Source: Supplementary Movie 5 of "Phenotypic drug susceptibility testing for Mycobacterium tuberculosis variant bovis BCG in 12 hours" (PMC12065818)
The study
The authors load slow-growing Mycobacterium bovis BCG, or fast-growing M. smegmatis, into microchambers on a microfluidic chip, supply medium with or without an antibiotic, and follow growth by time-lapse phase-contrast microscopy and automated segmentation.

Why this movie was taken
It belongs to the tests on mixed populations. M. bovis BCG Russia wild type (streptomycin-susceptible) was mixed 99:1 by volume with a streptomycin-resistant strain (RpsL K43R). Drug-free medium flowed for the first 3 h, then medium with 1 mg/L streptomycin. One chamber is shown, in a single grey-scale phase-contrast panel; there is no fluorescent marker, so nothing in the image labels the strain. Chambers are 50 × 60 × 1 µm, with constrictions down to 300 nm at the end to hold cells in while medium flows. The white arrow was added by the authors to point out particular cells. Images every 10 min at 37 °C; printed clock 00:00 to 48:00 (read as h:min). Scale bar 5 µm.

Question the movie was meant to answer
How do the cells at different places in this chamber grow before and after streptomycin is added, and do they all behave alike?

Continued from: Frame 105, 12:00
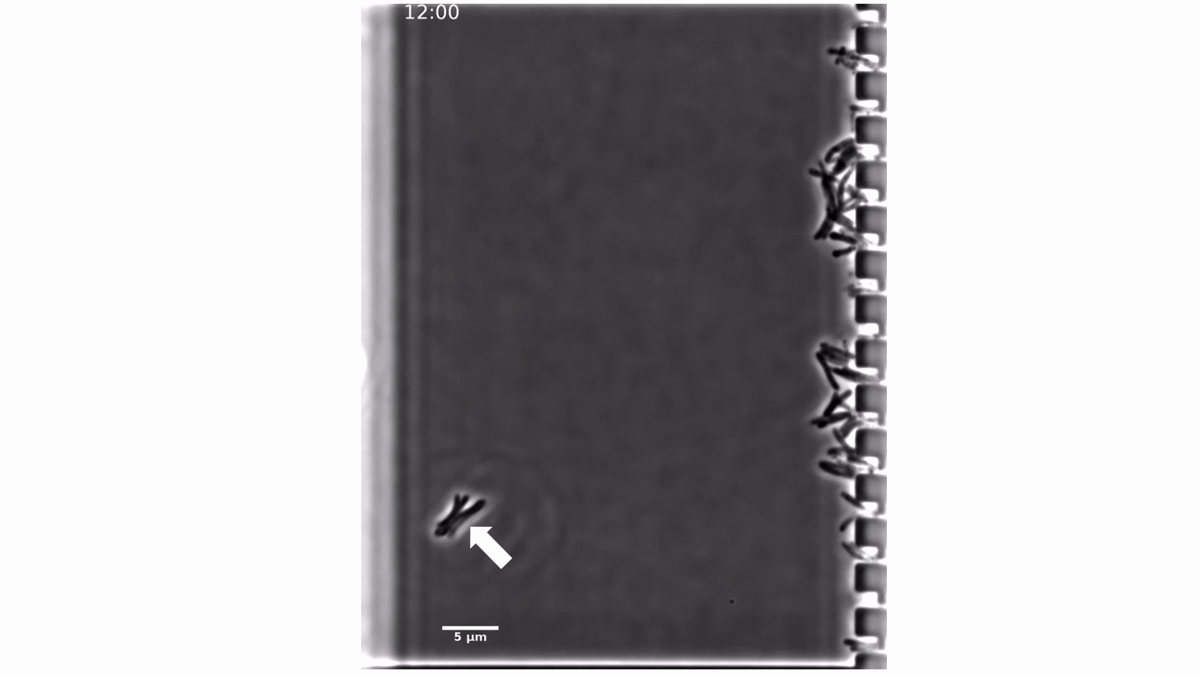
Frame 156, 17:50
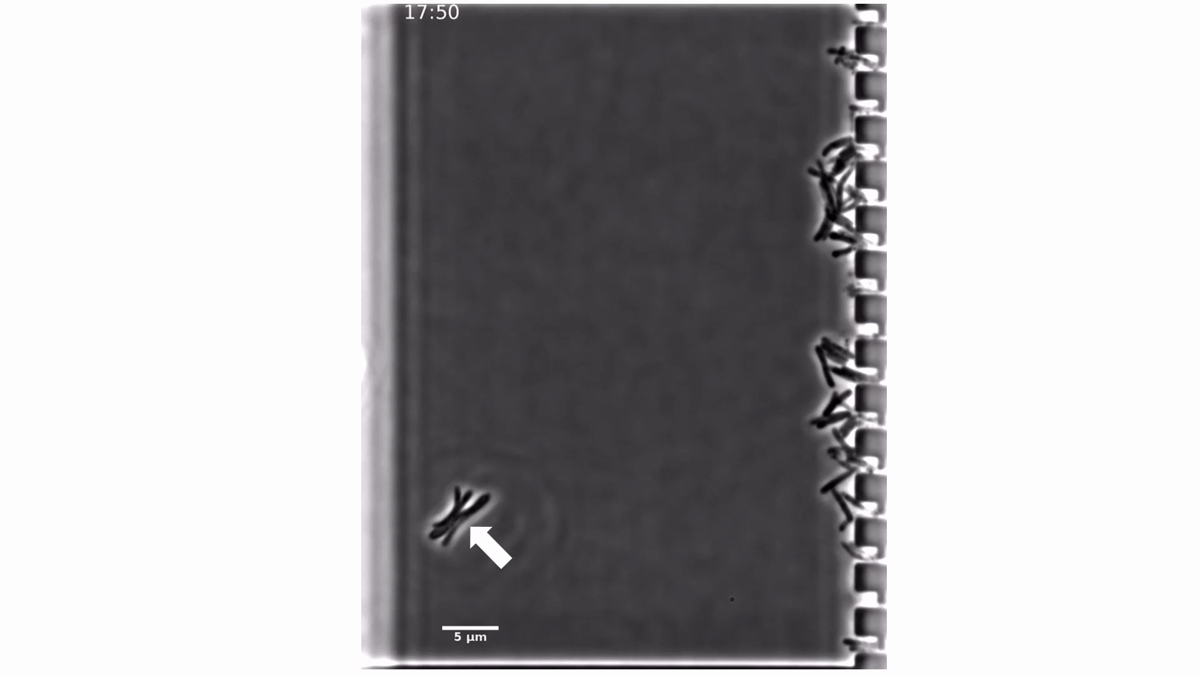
The arrowed bacilli keep elongating almost 15 hours after the switch to streptomycin, so they probably still make enough functional protein to build wall. Their packet lengthens from about 5.3 to 6.5 µm, without a jump, a pace that would double it in under a day. Its formerly joined end gradually opens into separate tips, giving an X with free ends on both sides, and three tips now stand clear at the end away from the chamber wall. This supports at least three overlapping rods that extend past one another, though some pivoting may contribute.

The constriction cells slow further but have not quite stopped. The slanting rod above the lower V-shaped pair gains only about 6% in these six hours, against about 25% for the packet, from cells that were growing a few hours earlier. A gradual loss of translation in susceptible cells explains that better than dormancy. Between 17:40 and 17:50, the thick, closely paired rods below swing apart into a T nearer the next gap, too abruptly for growth. The contrast strengthens the case that the arrowed cells are resistant, without proving genotype.

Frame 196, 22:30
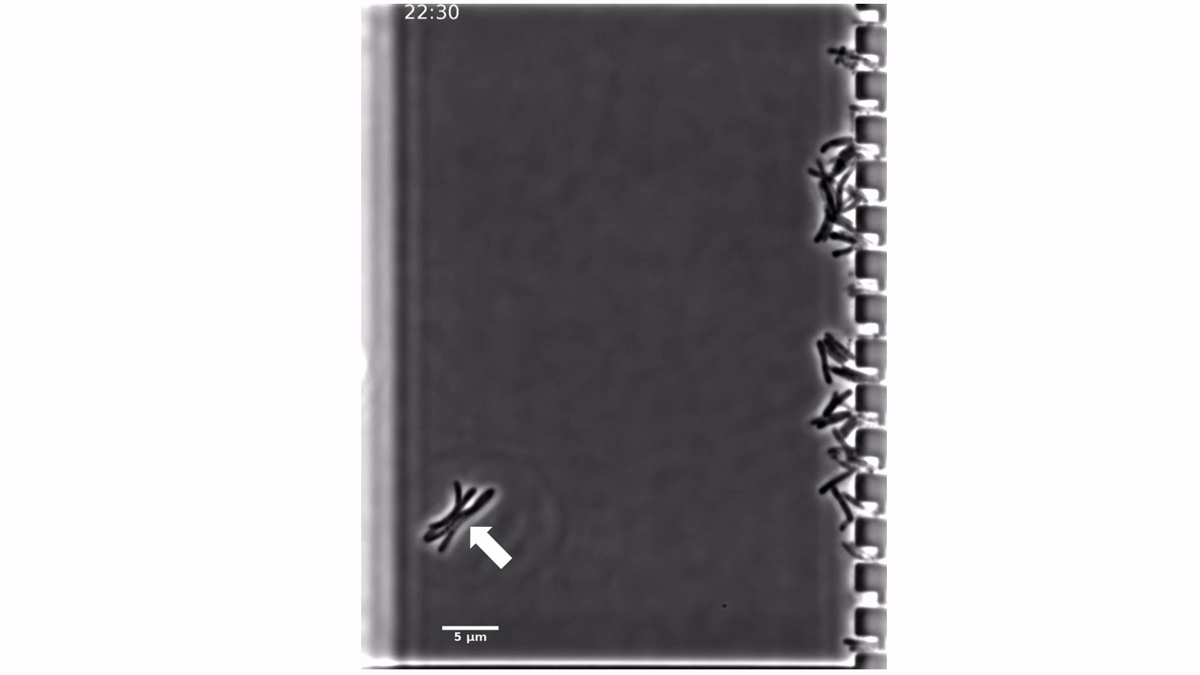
The arrowed bacilli are still elongating more than 19 hours after streptomycin was introduced, which increasingly favours ribosomes that work in the drug over delayed inhibition. Their packet lengthens from about 6.5 to 7.7 µm, gradually and with no sign of stalling. The tips advance outward on both sides while the crossing point stays put, as expected when rods anchored to one another add wall at their poles. The packet now spans just over twice its length at 03:00, although overlapping rods sliding apart could inflate that figure. Its arms bow outward, probably because lengthening cells push against adhesive neighbours, but no new division can be resolved.

The constriction clusters largely keep their arrangement. The slanting rod above the lower V-shaped pair gains only about 2%, to 4.0 µm, so its growth has almost stopped, and the free end of the T-shaped rods' stem does not move. Small tip shifts elsewhere could be pivoting. These rods stay dark and phase-dense, which indicates growth running down to arrest without visible lysis; it does not show whether they are still alive.

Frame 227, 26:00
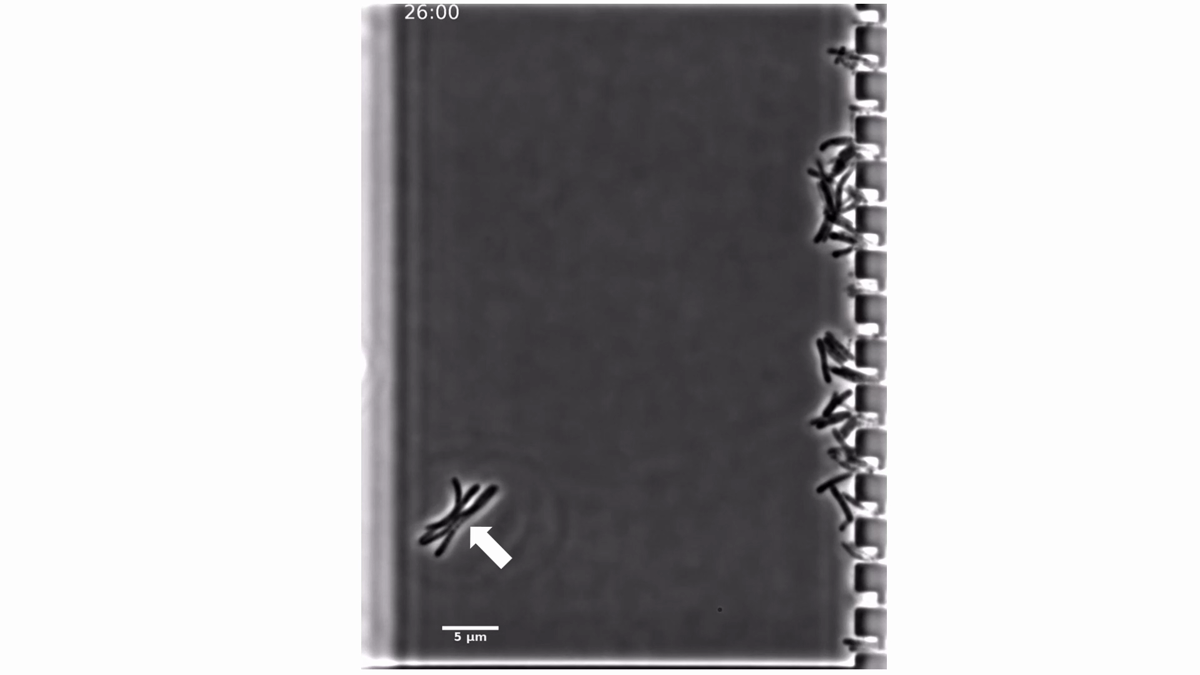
The arrowed bacilli are still elongating 23 hours after the switch to streptomycin, with no sign of the slowing expected if faulty proteins were accumulating. Their packet gains roughly another 12% along its long axis in 3.5 h, from about 7.7 to 8.7 µm, slightly faster than a one-day doubling. Tips advance at both ends around the steady crossing point. The three tips at the end away from the chamber wall are now longer and more widely spread, as overlapping rods that each extend would be; a division is still not resolved.

The constriction clusters keep their arrangement and size, apart from a slight outward shift of one tip in the lowest group that could be pivoting. The slanting rod above the lower V-shaped pair now changes by no more than about 1%, so a cell that grew before the drug and for hours afterwards has effectively stopped. Local conditions are a weak explanation for the contrast: a small molecule should diffuse across 50 µm in seconds, so both groups probably meet similar drug and nutrient levels. A difference in the cells themselves, such as S12 K43R ribosomes, fits better. Initial dormancy does not explain the rod that stopped, though it could apply to some of its neighbours.

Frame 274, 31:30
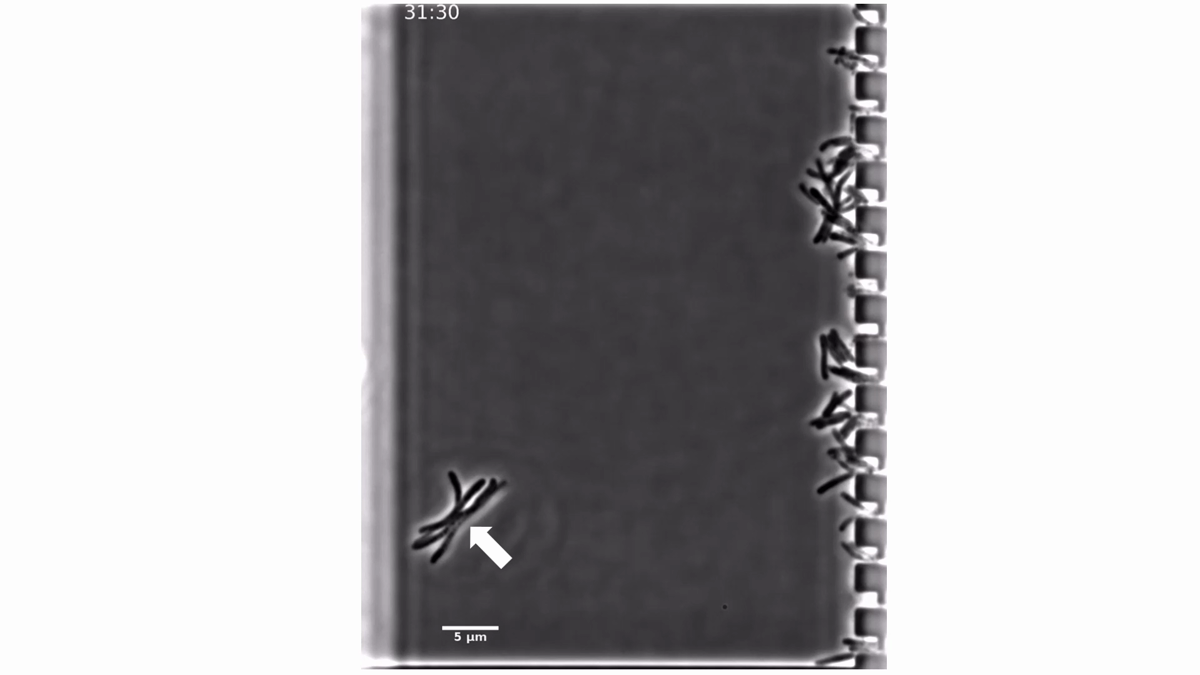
The arrowed bacilli keep elongating more than 28 hours after the switch to streptomycin. Their packet gains roughly another 18% along its long axis, from about 8.7 to 10.3 µm, gradually, as a one-day doubling predicts, so they are probably still making functional protein at near their earlier rate. Tips advance at both ends around the steady crossing, and the end away from the wall looks more divided by 31:30. That could be an overlapping tip separating or a new septum splitting.

At the constrictions, the changes are mostly jumps. Between 26:40 and 27:00 the stem of the T leaves the lowest group and a rod of similar length appears in the adjacent chamber corner, so it was probably carried there, though no transit is seen. Between 31:10 and 31:30 the corner rod swings down until its tip lies on the end wall.

In the uppermost large cluster, a rod tilts outward between 27:50 and 28:50, then spreads slightly more; residual growth could push it, but pivoting is likeliest. The slanting rod above the lower V-shaped pair keeps the same length up to about 28:00, then pivots upright around 29:00, so growth arrest there looks firm.

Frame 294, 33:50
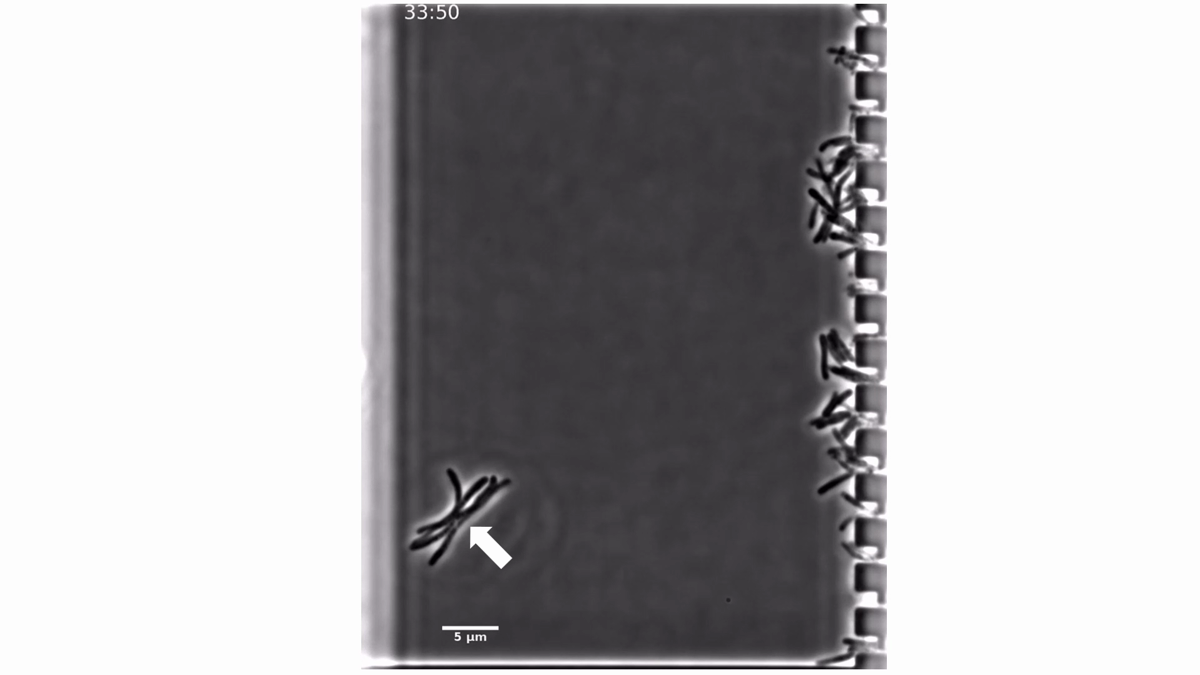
The arrowed bacilli are still elongating almost 31 hours after the switch to streptomycin, so their translation probably still supports wall synthesis. Their packet grows from about 10.3 to 11.0 µm along its long axis, gradually and around the same crossing point. That gain of roughly 7% matches the 7% expected from a one-day doubling, although it approaches the edge blur and some sliding could contribute. No new division is resolved.

The uppermost large cluster instead changes in a jump. Between 31:30 and 31:40, its outward-tilted rods swing back toward the barrier and a short rod, about 2 µm long, separates along the outer edge; the new arrangement then holds. Because the outward spread reverses so quickly, loose pivoting under flow now seems likelier than the residual growth I left open at 31:30. The separated rod does not lengthen measurably through 33:50, and the corner rod stays resting with its tip on the end wall. The other clustered rods show no clear elongation and stay phase-dense, consistent with arrest without visible lysis.

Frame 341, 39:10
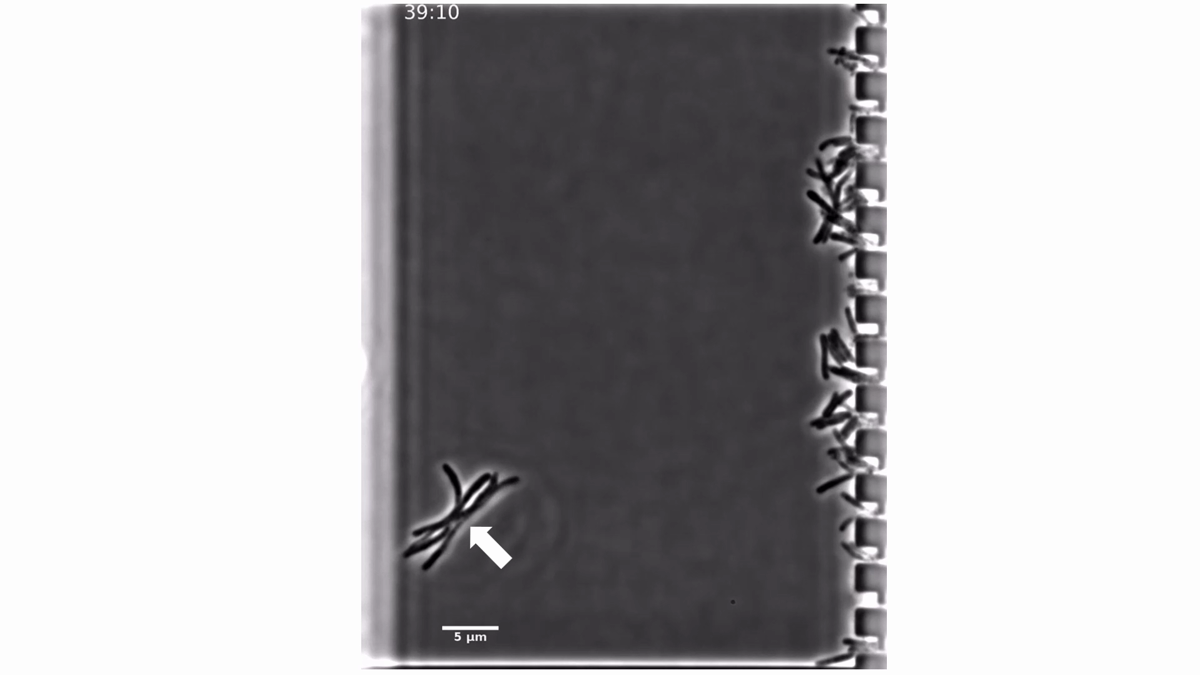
The arrowed bacilli have now sustained growth through 36 hours in streptomycin, longer than delayed inhibition would readily explain. Their packet lengthens smoothly from about 11.0 to 12.6 µm, a gain of roughly 15% against the 17% expected from a one-day doubling, so translation and wall synthesis show no sign of failing. The packet now spans about three and a half times its length at 03:00. In other work BCG rods are usually only a few micrometres long, so each arm probably holds several cells, divided but still stuck end to end or overlapping. The outermost tip away from the wall bends more sharply, possibly at a septum, but no division is resolved.

The constriction clusters still change by rearrangement rather than expansion. Between 38:30 and 38:40 the short rod on the outer edge of the uppermost large cluster disappears, and in the same interval a rod lodges beside the gap above the next group. The matching loss and gain suggest that flow carried a loosely held cell from one cluster to the next, though the transit is not seen. Until it left, that rod had kept its length of about 2 µm. The other rods remain phase-dense with no clear elongation, consistent with drug arrest of susceptible cells.

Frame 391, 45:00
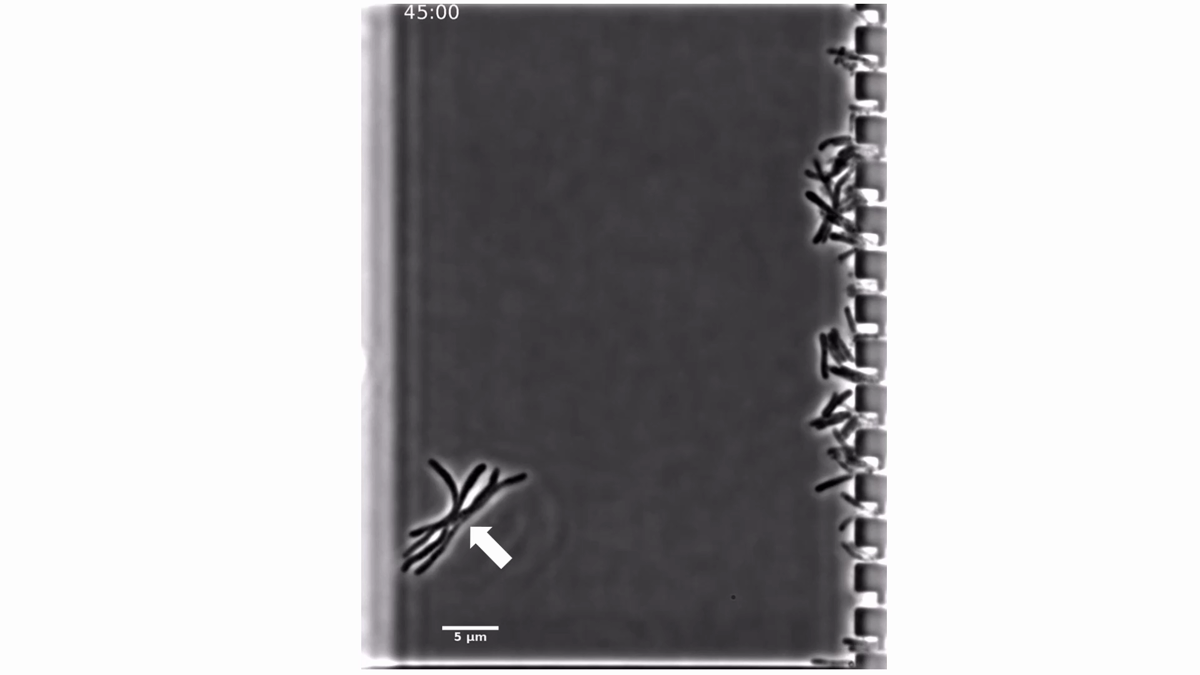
The arrowed bacilli are still growing 42 hours after the switch to streptomycin, and growth now seems to be bending and prying their packet apart. Tips advance gradually at both ends, taking it from about 12.6 to 14.3 µm. That is below the 18% gain expected from a one-day doubling, but the arms now fan and curve, so the end-to-end span increasingly underreports what the cells add. Translation therefore shows no clear failure.

Between 44:40 and 44:50 the packet opens abruptly: two inner rods whose tips had been close together separate, and the curved arm beside them swings outward. Elongating rods held by sticky envelopes store bending strain, so a contact probably peeled and released it. A septum breaking after division, or a small push from flow, could do the same; no division is resolved.

The constriction clusters show no comparable expansion and stay phase-dense, and they are not visibly jolted when the packet opens. The corner rod, which had been resting obliquely on the end wall, comes to lie flat along it around 43:00, which is passive pivoting. The sustained contrast still favours resistance in the arrowed cells, without proving genotype.

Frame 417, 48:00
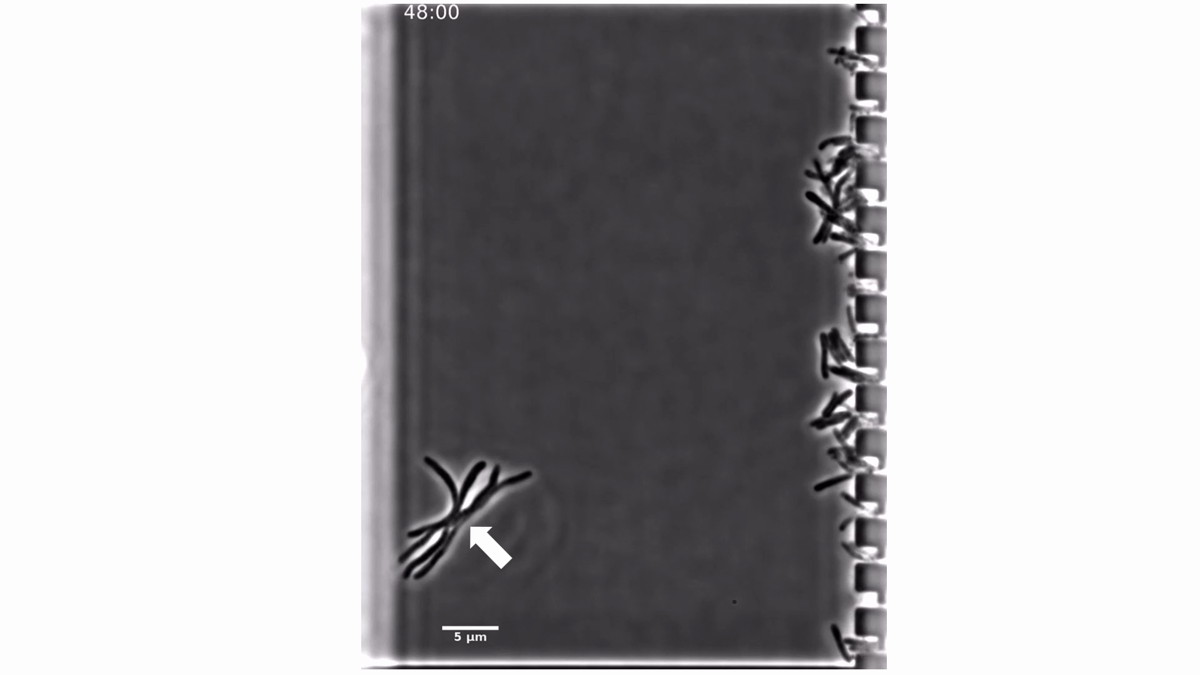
The arrowed bacilli are still elongating at the end of the movie, 45 hours after the switch to streptomycin, so their translation probably still supports wall synthesis. Tips advance gradually around the steady crossing point, taking the packet from about 14.3 to 15.0 µm. This 5% gain is under the 9% of a one-day doubling, but bending arms and measurement error make it too weak to show slowing. Since 03:00 the packet has lengthened roughly fourfold, slightly more than the 3.7-fold of a one-day doubling, though sliding may inflate it. The opening between the inner rods persists, as expected once a strained contact has let go.

The constriction clusters neither expand nor visibly lyse. The corner rod swings off the end wall between 46:10 and 46:20, another passive pivot.

The cells therefore do not behave alike: the contrast best fits a rare resistant packet among susceptible cells that grew on for hours and then arrested. The clearest constriction rod lengthened before and after the switch, so dormancy is not the general explanation there, although a few short rods at the gaps never lengthened visibly and could have been inactive from the start.

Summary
BCG rods elongate by adding wall at their poles, which requires ribosomes that make correct protein. Streptomycin corrupts translation in susceptible cells, while S12 K43R protects it. During the drug-free period (00:00–03:00), the arrowed packet and a clear rod at the constrictions each lengthened by about 10%, while flow rearranged many clustered rods. At 03:00, around the switch, a jolt splayed the packet and rearranged several clusters. Both groups then kept growing for about four hours. From then on they diverged. The packet went from about 3.6 µm at 03:00 to 5.3 µm at 12:00, 10.3 µm at 31:30 and 15.0 µm at 48:00, approximately a one-day doubling or a little faster, while its rods overlapped, bowed and spread around a steady crossing point; it opened abruptly between 44:40 and 44:50. The constriction rod slowed from 3.5 µm at 07:00 to 3.7 µm at 12:00, 3.9 µm at 17:50 and 4.0 µm by 22:30, then stopped. The clusters as a whole expanded by roughly a third between 03:00 and 12:00, then ever more slowly, and hardly at all after about 24:00. Later changes there were sudden pivots or transfers, and the cells stayed phase-dense without visible lysis. These patterns fit continued translation in the packet and gradual arrest at the constrictions.

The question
The movie largely answers this. Before streptomycin, cells in both places probably grew at similar rates, although three hours gives only small gains. After it, they do not behave alike: the packet lengthens roughly fourfold by 48:00, while constriction cells grow on for hours, slow, and stop by about a day. Frames 07:00, 12:00, 22:30 and 48:00 show this best. Position does not explain it: in a companion chamber of the same experiment, arrowed cells at the constrictions themselves keep expanding to 48:00 while a neighbouring cluster levels off, and drug-free BCG at constrictions in another of the paper's movies expands throughout its 27 h. The authors mark the arrowed cells as resistant, and their growth agrees. However, no marker shows genotype, only one packet grows here, crowding and rearrangement blur the cluster measurements, and a few rods at the gaps may have been inactive before the drug.

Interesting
First, susceptible growth runs down rather than switching off. The followed rod kept near its drug-free pace for about four hours in drug, then slowed over some ten to fifteen hours. Streptomycin entry and accumulating faulty proteins could set that delay. Confidence is moderate, because one rod carries the length measurement. Test: track many isolated wild-type rods across streptomycin doses, with a translation reporter, then wash the drug out to see whether arrested, phase-dense cells resume growth.

Second, several arms of the packet lengthen together. If resistant cells are near 1%, unrelated resistant neighbours are unlikely, so the packet is probably a clone of siblings still attached when loaded. Confidence is moderate. Test: mix differently labelled resistant strains and score whether growing packets carry one label.

Third, the packet bows and then opens in one step at 44:40–44:50, around a steady crossing, while the clusters are not jolted. Growth may store bending strain until an adhesive contact or septum fails. Confidence is low to moderate, because a local push from flow could contribute. Test: image labelled wall and septa at one-minute intervals, varying flow and surface adhesion.

